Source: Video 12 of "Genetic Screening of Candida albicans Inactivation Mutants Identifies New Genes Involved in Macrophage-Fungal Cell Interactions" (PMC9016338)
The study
The authors screen conditional mutants of the fungus Candida albicans for altered uptake by cultured macrophages, then film selected deletion mutants with mouse RAW 264.7 or human macrophages.

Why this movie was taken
It is the control for the human macrophage assays. Two fungal strains of the same wild-type background (CAI4), one tagged with GFP (green) and one with RFP (red), are mixed with macrophages derived from human blood monocytes (differentiated 6 days with M-CSF). No mutant is present. The macrophages carry no stated fluorescent label and are seen in transmitted light. Single panel, bright field overlaid with green and red; 40X, widefield, 37 °C, 5% CO2. The recording lasts 4 h; 49 frames fit the 5 min interval given for the screen, but the interval is not stated for this movie. No clock or scale bar is printed. Identity rests on file number and caption; other movies in the set also show red and green fungi with macrophages.

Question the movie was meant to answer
How do human macrophages interact with and take up the two tagged wild-type strains over time, and does the tag colour matter?

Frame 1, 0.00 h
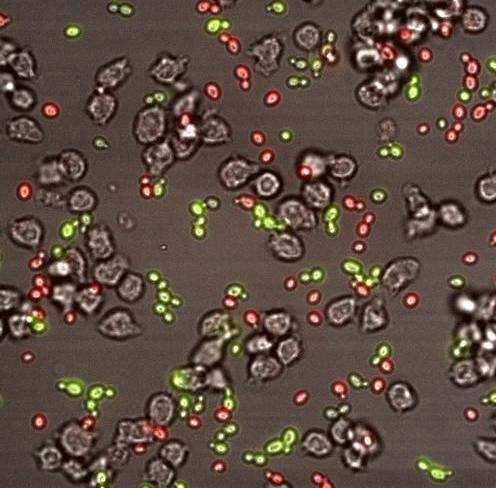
Two populations share this dish: human monocyte-derived macrophages, and *Candida albicans* of one wild-type background carrying either GFP or RFP. From other work, macrophages recognise fungal wall β-glucan and mannan through receptors such as dectin-1 and the mannose receptor, then push actin-driven membrane around the yeast and seal it into a phagosome that acidifies. *Candida* counters by switching from budding to hyphal growth, which warmth, serum and the phagosome can promote, and hyphae can stretch or pierce the host cell. With no mutant present, the two strains should be taken up alike unless the tag itself matters.

At the start, the fungus is almost entirely in yeast form: ovoid cells, many bearing buds, so they are probably growing, with no long hyphae. Most of both strains still lie free between macrophages. GFP yeast more often sit in small budding chains or clumps, RFP yeast as singles or pairs, a difference that could bias uptake per encounter. GFP brightness varies between cells, so dim yeast could be missed. The macrophages are mostly rounded and weakly spread, some clustered, a few with short protrusions. Several already touch yeast, and some fungal signal overlaps macrophages and their clumps, but a single widefield plane cannot separate engulfed yeast from those lying above or below.

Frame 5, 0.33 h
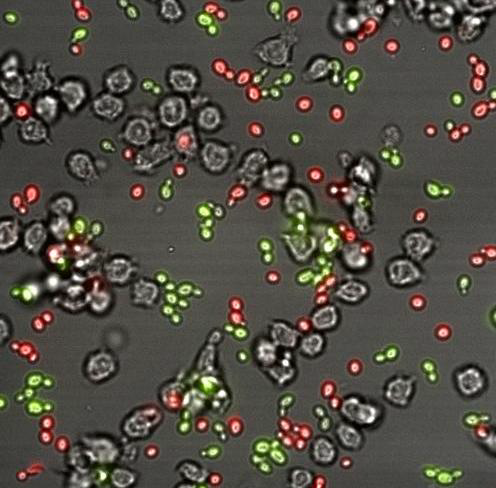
Macrophages are now actively seeking out and handling yeast, and some have probably completed uptake. Most free yeast keep their positions relative to one another while macrophages move about a body width between frames, so the macrophages are crawling rather than being carried by flow. Whether fungal cues steer them or they meet yeast by chance is unclear.

Around the central GFP chains, macrophages gather, lengthen and reach from one chain toward the next, consistent with actin-driven protrusion. Budding chains are bulky targets, which may explain why this contact continues without clear engulfment. In the lower cluster, two neighbouring macrophages touch RFP yeast, then separate, each keeping RFP signal within its outline. Signal that travels with its host favours internalisation, though firm surface attachment is still possible.

Both strains are being captured, with no convincing preference yet. Many yeast remain free, and the fungus is still predominantly in yeast form, so these early encounters do not depend on obvious hyphae.

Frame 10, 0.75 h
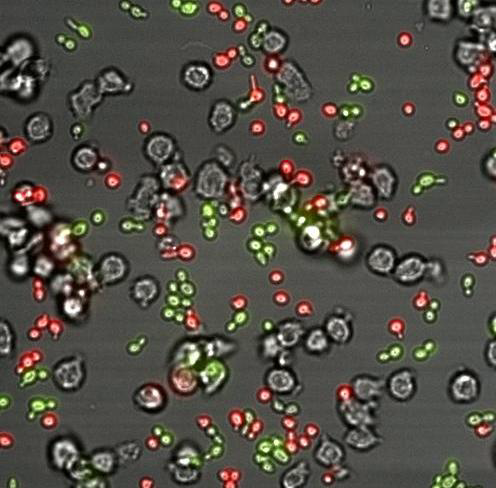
Macrophages keep working at their captured yeast, and the case for uptake is strongest in the lower cluster. There the two RFP-bearing macrophages crowd together and part again, each still carrying RFP signal, while a neighbour has rounded up around GFP signal. Signal that stays with its host through such movement makes phagosomes likely, for both strains.

Elsewhere, contact is only partly productive. The central macrophages draw into a tighter, thicker clump around the GFP chains, probably by pulling on adherent yeast, yet several GFP yeast are left beside it as a free group. Near the top, a macrophage lies over an RFP chain at 0.67 h and pulls it apart: the middle cell leaves the row and by 0.75 h sits blurred at the macrophage's front edge, while cells on either side stay free. One cell is thus plucked out, though not yet enclosed.

Some free yeast of both strains now bear elongated projections, clearest in an RFP yeast left from that chain. These are probably early germ tubes, though long buds remain possible. Neither tag shows a clear advantage.

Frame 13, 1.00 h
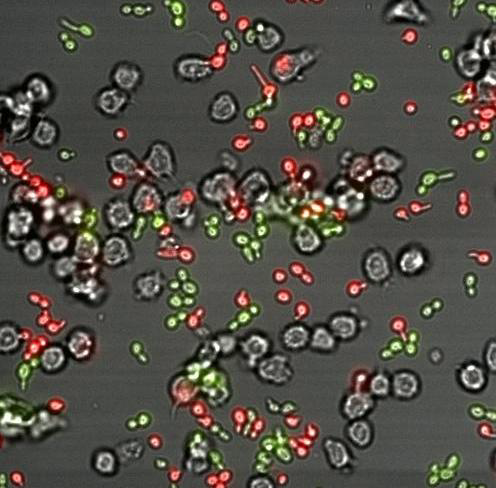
Uptake now looks convincing for RFP yeast. Near the top, the RFP cell plucked from its chain and held at the macrophage's edge at 0.75 h lies within the outline by 0.83 h, and stays there while the host rounds up, moves and elongates. From first overlap with the chain at 0.67 h the capture took about ten minutes, or slightly more, with only the last step inside five; mouse macrophages filmed elsewhere took about six minutes on average from contact for yeast (PMC3305454). In the lower cluster, one RFP-bearing macrophage breaks away and crawls about three body widths with its signal, strengthening the case for a phagosome over loose attachment. Its weaker, blurred RFP could reflect focus or quenching in an acidifying phagosome.

Toward the lower-left edge, macrophages converge on GFP yeast and shift with them, leaving a neighbouring RFP yeast outside. GFP cells are being captured too, so no tag preference is evident.

Meanwhile, projections on free yeast of both strains lengthen as thin, straight extensions. This supports germ tubes over long buds, and shows hyphal growth starting without engulfment, probably driven by warmth and medium.

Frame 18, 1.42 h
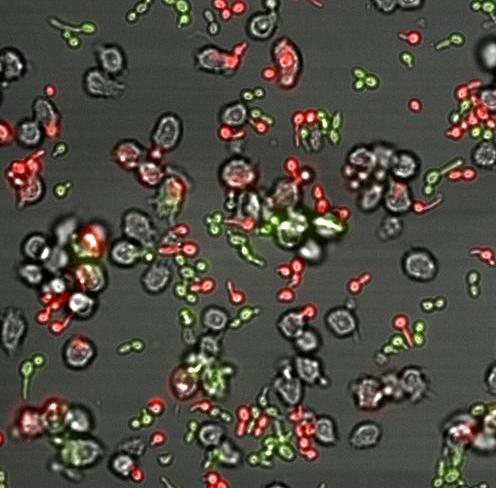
Macrophages are now feeding repeatedly, so one capture does not stop the next. The upper macrophage that took in RFP yeast before 1.00 h contacts a neighbouring RFP yeast with a germ tube, draws it close over about 20 min, and ends elongated with RFP along its body. Probably it engulfed the tube lengthwise, a slower job than its earlier capture, as membrane must extend along a longer target.

Left of centre, an RFP-bearing macrophage reaches a bright GFP yeast and then moves off with both signals, so the two strains probably share a host. Toward the lower-left edge, macrophages clear a free RFP group, leaving a germ-tube-bearing GFP yeast behind. RFP-bearing macrophages look more numerous, but GFP dimness and clumping prevent calling this a tag effect.

Free germ tubes of both strains keep lengthening, while some GFP groups still look like budding yeast. Filamentation is therefore uneven, and uptake is increasingly competing with fungal growth.

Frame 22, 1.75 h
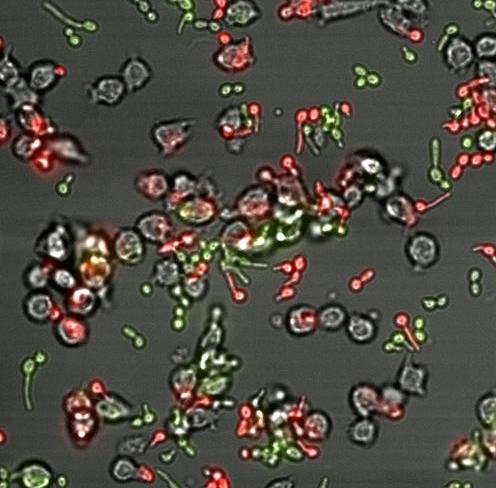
Uptake is continuing, and a clear GFP capture now joins the earlier RFP ones. Left of centre, a macrophage touching a small GFP group at 1.42 h has GFP within its outline by 1.58 h and keeps it through 1.75 h, leaving one GFP yeast outside. The group was probably split during capture, so clumping delays uptake without preventing it. Below the central clump, another macrophage with an RFP cell at its edge at 1.42 h has it inside by 1.50 h, elongating around it and then rounding up. The dual-signal macrophage still carries both strains, supporting a shared host.

Extended targets are handled more slowly. At the top of the lower cluster, a macrophage grips the near end of a GFP chain by about 1.50 h and draws out behind it. By 1.75 h the chain has not been engulfed: its free end has swung by more than a macrophage width and still projects, so the cell holds and turns its target by one end, probably through actin-linked adhesion. To the right, an RFP germ tube remains largely outside the macrophage contacting its yeast end. Free germ tubes of both strains keep lengthening, so resistance to engulfment may rise with length. Neither tag clearly determines uptake.

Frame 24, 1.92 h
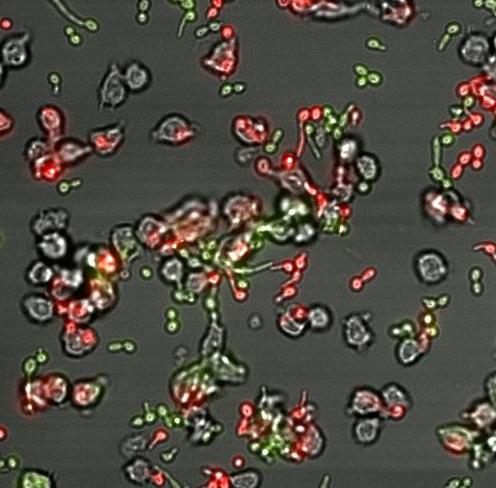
Macrophages are now taking in germ-tube-bearing *Candida* in about ten minutes, so tubes of this length do not reliably block uptake. On the right, the RFP cell held by its yeast end at 1.75 h is covered by 1.83 h except for the outer part of its tube. By 1.92 h the long straight tube is gone from view and RFP lies within or against a compact macrophage pair, with only a faint short spike outside. The macrophage has probably advanced its actin-driven cup along the tube, perhaps folding it, as macrophages elsewhere can do (PMC8053999).

Above the central clump the case is clearer. Another macrophage lying against an RFP cell with a tube at 1.75 h has half covered it by 1.83 h. By 1.92 h it has gathered in that cell and a second tube-bearing RFP cell, and it bulges around their signal, leaving a touching GFP pair outside. GFP cells are still being reached, though: at lower left, RFP-bearing macrophages lie over a GFP germ tube while its yeast end stays exposed, and at right a macrophage crawls to a mixed group and bunches it together. The clearest captures here are RFP, but so few events, with differing geometry, cannot show a tag effect.

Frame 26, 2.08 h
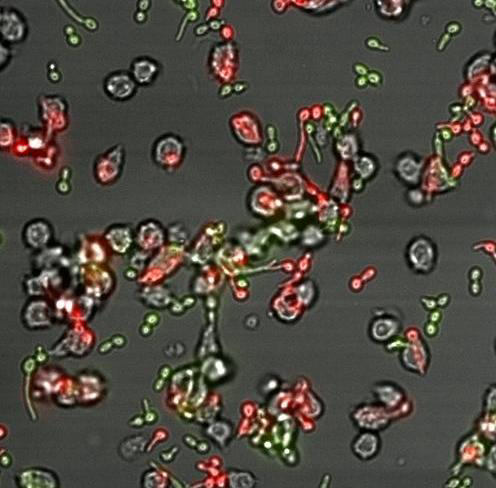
Engulfment is now separating into real captures and contacts that let go. At lower left, RFP-bearing macrophages pull away from the GFP germ tube they overlapped, exposing it as a long, straight filament beside its yeast end. They had lain over it or failed to seal around it.

At right, the macrophage that bunched the mixed group draws an RFP cell away from its GFP neighbours. It elongates with RFP along its body while the yeast end protrudes, suggesting uptake tube-first. Two GFP groups stay outside, and another GFP cell is only touched.

GFP uptake is still likely elsewhere: left of the central clump, a macrophage with GFP at its lower edge rounds up with faint signal inside its outline. Farther right, the RFP-bearing pair has crawled up to a GFP filament with its cargo, supporting internalisation and repeated feeding. Outcomes seem to follow geometry and access, with tag effect unresolved.

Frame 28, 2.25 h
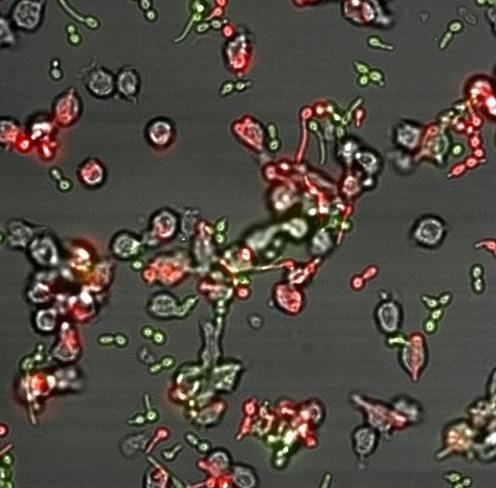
Macrophages are shaping themselves around awkward cargo, and GFP cells are again among their targets. Left of the central clump, a macrophage that only touched a GFP pair at 2.08 h is lengthened by 2.25 h, with a narrow extension apparently sheathing the pair. This looks like a phagocytic cup part-way along its target, though sealing is not shown.

At the right-hand mixed group, the macrophage with RFP signal rounds up with GFP inside its outline while one GFP yeast stays outside, so it may be taking both strains. Farther down, the tube-first RFP cell has its yeast end closer to the host outline. That macrophage stays drawn out with a pointed far end, as if the stiff filament sets its shape; no rupture is visible.

At lower left, RFP-bearing macrophages lie over the GFP filament again, but their earlier release there makes this renewed contact, not proven uptake. Many free GFP groups remain uncontacted, so access still confounds any tag comparison.

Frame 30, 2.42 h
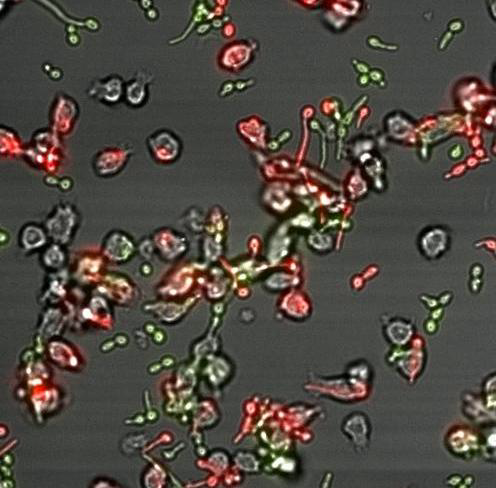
Some macrophages are now carrying off their cargo while others stall around filaments. Left of the central clump, a macrophage with GFP at its margin pulls away from the neighbouring GFP yeast by 2.42 h with GFP signal inside its outline, which strengthens the case for internalisation. Just below the clump, the macrophage sheathing a GFP pair ruffles, then lengthens along it. The pair is no longer distinct outside, so the cup has probably advanced, though closure remains unproven.

The tube-first RFP cell is different: its yeast end still protrudes clearly, with no further gain. Probably the rigid filament blocks closure of the cup. A second macrophage now joins it at the adjacent GFP cells.

At the upper-right mixed group, the dual-signal macrophage stretches into a bridge with GFP along its body, but one GFP filament plainly projects from its side, so not all of this signal is cargo. The lower-right RFP-bearing macrophage is also drawn out along its cargo. Both strains thus deform their hosts, with no visible rupture and no clear tag effect.

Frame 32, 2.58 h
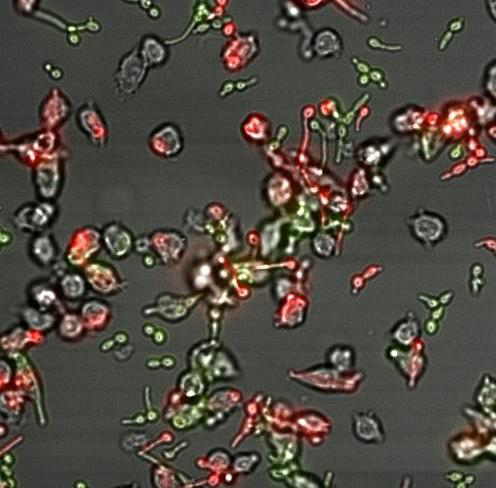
Macrophages are still finding new targets while several stay bent around cargo they cannot easily close over. At upper left, a macrophage crawls onto a free GFP pair that is no longer visible outside by 2.58 h; it may be captured or merely covered. Near the top, two macrophages without obvious cargo crawl together until one touches the tip of a long GFP filament.

Some GFP filaments still resist: at lower left one is exposed again along much of its length beside RFP-bearing macrophages. At upper right, the dual-signal macrophage compacts but leaves GFP filaments projecting, so it has gripped this group without enclosing all of it. The lower-right RFP-bearing host becomes a straight spindle, probably propped by a stiff filament.

At the central clump's left edge, a stretched, cargo-bearing macrophage gives way within five minutes to a bright, blurred mass. It probably rounded up out of focus; death is possible but unproven.

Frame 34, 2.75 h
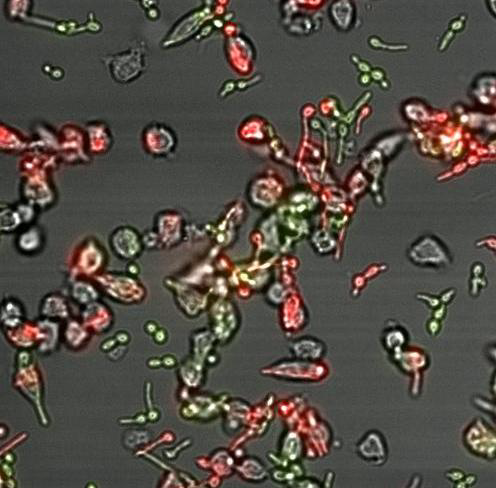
Macrophages are now engulfing filaments from whichever part they reach, and adjusting their grip along them. Near the top, the macrophage that touched the tip of a long GFP filament stretches along it within ten minutes, becoming a spindle with GFP along its axis up to the filament's clump. Its former partner moves off and spreads. This looks like tip-first advance of an actin-driven cup, though attachment at the clump may prevent closure.

At lower left, an RFP-bearing macrophage wraps the middle of the previously exposed GFP filament, leaving yeast end and tip projecting: a grip that encloses only part of the target. To the right, the RFP cell taken tube-first changes abruptly between 2.67 and 2.75 h: its host rounds up around the yeast end and leaves the tube exposed, so that tube was never securely internalised.

The blurred mass beside the central clump spreads into a broad sheet, favouring a living, out-of-focus macrophage over death. Both strains meet partial uptake, without a clear tag effect.

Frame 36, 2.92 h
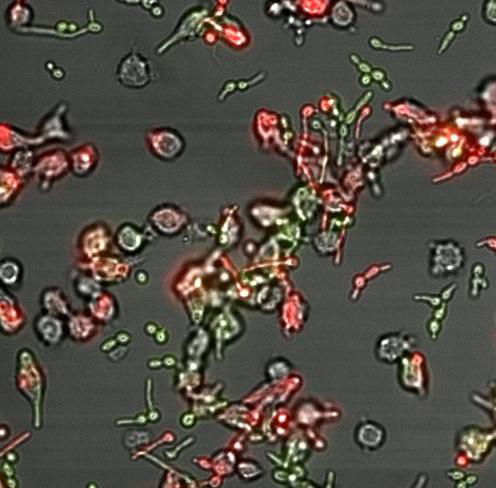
Macrophages are repeatedly repositioning on filaments too long or rigid to enclose at once. On the right, the host that had rounded around the yeast end of an RFP cell stretches along its exposed tube by 2.83 h. By 2.92 h it has shortened around the tube, with the yeast end now outside. Probably an open actin-driven cup slides along the filament, so covering one end releases the other; my 2.75 h picture was one phase of this shuttling.

Near the top, the spindle-shaped macrophage draws its body toward the fungal clump, leaving a narrow tail along the GFP filament. At lower left, the GFP filament's host now also covers much of the yeast end, but the tip still projects.

The RFP-bearing spindle below the central clump crawls into the lower cluster with its cargo, so deformation has not stopped migration. Beside the central clump, the blurred sheet contracts into an RFP-bearing mass, again favouring a live cell. Partial enclosure affects both strains.

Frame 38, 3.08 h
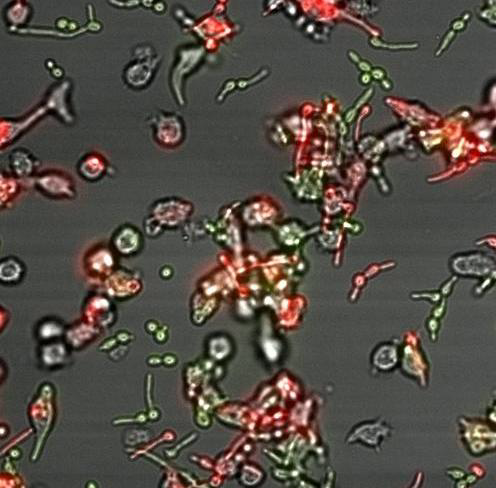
Macrophages are now hauling filaments away with them, even when enclosure looks incomplete. Near the top, an RFP-loaded macrophage climbs onto the fungal clump while the host stretched along the GFP filament swings away, its GFP-bearing tail turning with it. The host's upper end stays close beside an RFP yeast, so whether the filament has come free, or is sealed inside, is not shown. At lower left, the host carries its GFP filament about one and a half macrophage widths and turns it, with both ends still projecting. Firm grip, probably through wall receptors coupled to actin, is thus enough for transport.

In the upper-right mixed group, macrophages cover previously exposed RFP and GFP filaments within about five minutes. Farther right, a macrophage without obvious cargo rounds up, then elongates onto a GFP cell. Not all contacts hold: at lower right, an RFP yeast separates from a GFP-bearing macrophage. Capture and release still show no clear tag dependence.

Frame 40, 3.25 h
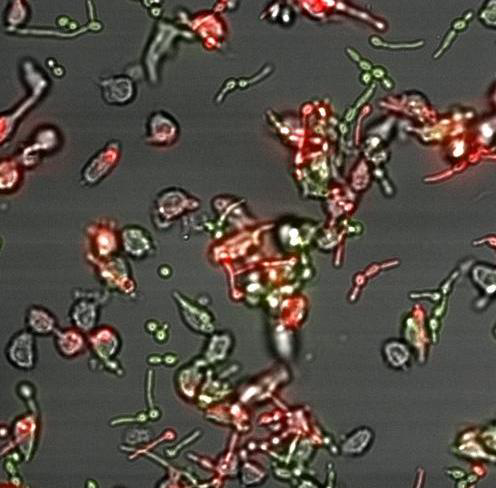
Macrophages now give strong evidence of GFP uptake by carrying cargo away from a clump. At the central clump's lower-left edge, a GFP-bearing macrophage pulls out on a narrow tether by 3.17 h. By 3.25 h it is free, a pointed spindle with GFP inside its outline, touching another macrophage below. The point may be a tail retracting after its last attachment gave way, or the imprint of a stiff filament inside.

Left of there, an RFP-bearing macrophage crawls onto a previously free GFP pair and rounds up with GFP within its outline, but part still projects. It is probably taking both strains, with the cup still open.

At lower left, the GFP filament's host slides the other way, covering the tip while exposing the yeast end, which again fits an unsealed cup shuttling along a filament. Near the top, the host of the GFP filament still reaches the RFP-loaded macrophage by one end. Tag effect remains unproven.

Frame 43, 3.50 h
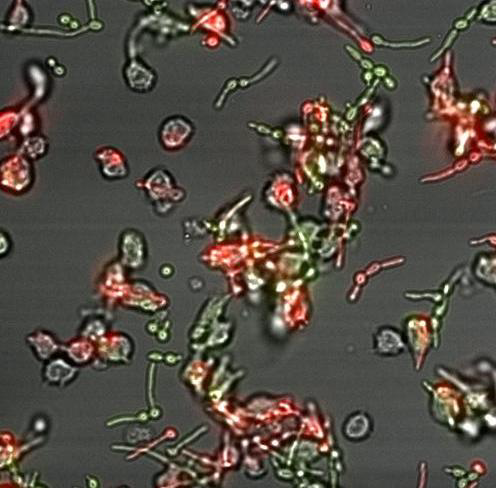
Macrophages are now breaking contacts between clumps while keeping grip on their cargo. At the upper right, an RFP-bearing macrophage bridging two fungal groups lets go by 3.42 h and draws back into one, probably by actomyosin contraction after adhesions fail. Below the central clump, another detaches and joins the lower cluster. Left of the clump, an elongated RFP-bearing macrophage rounds up within five minutes and keeps its signal while crawling, as expected for internalised cargo. Its neighbour carries an RFP filament that projects from both sides, so transport again does not require closure.

The GFP-bearing spindle keeps its point through 3.42 h while pivoting, then broadens and reaches back toward the clump. A point that lasts ten minutes or more fits a stiff filament inside better than a retracting tail. Near the top, a second macrophage engages the first host's tail, which bends into an arc; whether the GFP filament itself bends is unclear.

Free tubes of both strains lengthen slightly, with no clear tag effect.

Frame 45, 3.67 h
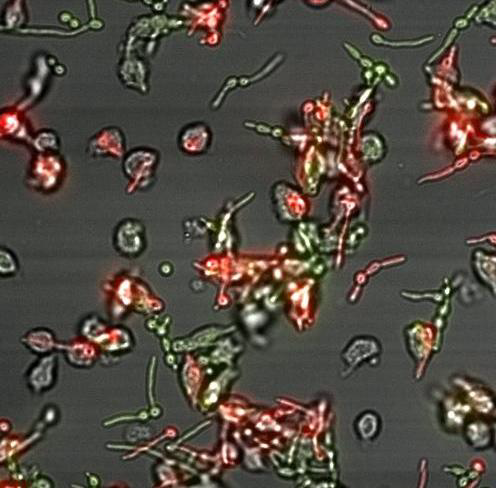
Macrophages are using their grip to turn and rearrange filaments, so enclosure shifts from one end of a target to the other. Left of the central clump, the RFP filament that projected from both sides of its host swings round, and by 3.67 h the macrophage has rounded over one end, leaving only the other outside. This is more coverage than at 3.50 h, but the phagocytic cup is probably still open.

Below the clump, a free GFP pair pivots by 3.58 h away from the tip of a neighbouring, stationary GFP filament, and the GFP-bearing spindle now meets it. A nearby macrophage probably tugged it, though no clear contact precedes the turn.

Near the top, the second macrophage stretches along the first host's tail until the two form one curved band, perhaps sharing the GFP filament. At lower right, a mixed-signal cluster compacts, but at least two filaments still project from it, one strongly out of focus, so it is not fully enclosed. Macrophages without obvious cargo still roam nearby, so capture remains uneven between hosts, with no clear tag effect.

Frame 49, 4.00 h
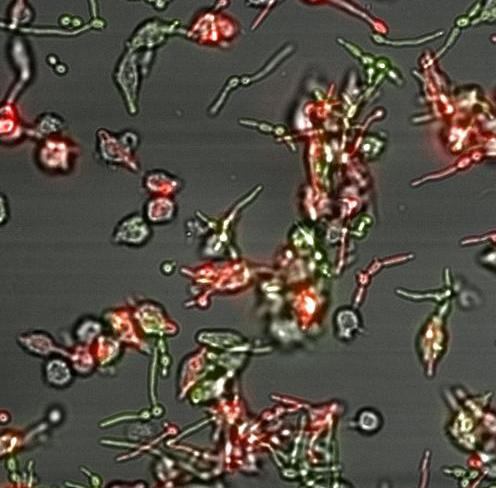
Macrophages end the recording still capturing *Candida*, but increasingly working on filaments they enclose only partly. Left of the central clump, a mixed-signal macrophage advances over one end of a free GFP chain, which swings toward its neighbouring filament by 3.83 h. By 4.00 h GFP lies within the host outline while the rest projects, fitting an open cup. On the right, the long-standing host of the tube-first RFP cell now covers the yeast end, leaves the tube's tip projecting, and has closed on the lowest cell of a GFP chain. Between them, a macrophage without obvious cargo reaches the tip of an RFP filament, a new contact only.

The central clump is thinning between two masses to a narrow strand, probably because macrophages contract on either side. Above left, three RFP-bearing macrophages meet and shift partners with their cargo; one becomes pointed along its filament, now mostly covered.

At lower right, filaments still project from the mixed cluster. Both strains are captured, carried and incompletely enclosed. No clear tag effect emerges, though uncounted events cannot exclude a modest one.

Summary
Human macrophages crawl, meet *Candida* and pull actin-driven membrane around it (mechanism from other work), while the fungus turns from yeast into filaments. At 0.00 h nearly all fungi are ovoid or budding and most are free. Early captures are quick: near the top, an RFP yeast is plucked from a chain at 0.67 h, lies inside the macrophage by 0.83 h and then travels with it. By 1.42 h macrophages are feeding repeatedly, some probably holding both strains, and both strains bear germ tubes. Tubes alone do not stop capture, since RFP cells with tubes are covered in about ten minutes (1.75–1.92 h). From about 2.1 h many filaments escape easy enclosure. Macrophages stretch into spindles, cover one end, release it, or drag filaments that still project. Uncontacted filaments also lengthen: one GFP tube grows by well over a macrophage width between 2.50 and 4.00 h, so engulfment is not needed for hyphal growth. By 4.00 h macrophages and filaments form large mixed masses. Capture continues, but enclosure is often partial, and I saw no clear host rupture.

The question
Partly answered. The movie clearly shows how macrophages handle both strains: contact, capture, transport, and later stalling on filaments. RFP uptake is best supported at 0.67–1.00 h and 1.75–1.92 h, GFP uptake at 1.42–1.75 h and 3.08–3.25 h, and probable shared hosts at 1.42 h. Partial enclosure affects both strains (2.42, 3.08 and 4.00 h). I found no clear effect of tag colour, but equality is not demonstrated. Early convincing captures were more often RFP, while GFP cells started in more chains and clumps. GFP also becomes harder to see: in an uncontacted GFP cell it falls by more than half between about 0.5 and 2 h, while a free RFP cell loses roughly a third between 1.0 and 4.0 h. Late GFP cargo is therefore easier to miss. Events were not counted, and one widefield plane cannot separate sealed phagosomes from surface attachment. A modest tag effect remains possible.

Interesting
First, some macrophages shuttle along filaments, covering one end as the other is exposed (lower-left GFP filament and right-hand RFP cell, 2.58–3.25 h). This could be an unsealed cup sliding on a rigid target. Elsewhere, partly engulfed hyphae are held by an F-actin cuff stable for 90 min or more, also seen in human macrophages (PMC5897098), so sliding would be a less settled state. I am fairly confident of the movement, less of the mechanism. Imaging F-actin in confocal stacks, with an outside-only fungal stain, would test it.

Second, filamentation is uneven: near the upper-left edge a small GFP pair shows no visible tube from 2.42 to 4.00 h, while a neighbouring GFP cell extends a long filament. It may be dormant, dead or late to respond. The difference is clear, the cause is not. Viability dye and single-cell tracking of a hyphal-gene reporter would help.

Third, GFP fades even in cells outside macrophages, so acid quenching cannot be the whole explanation; bleaching, dilution into the growing filament or changed expression could each contribute. RFP signal also spreads diffusely over some hosts (1.42 h). Both bias colour comparisons. Swapping tags, unilluminated control fields, pH-insensitive reporters and blocking acidification would separate these causes.

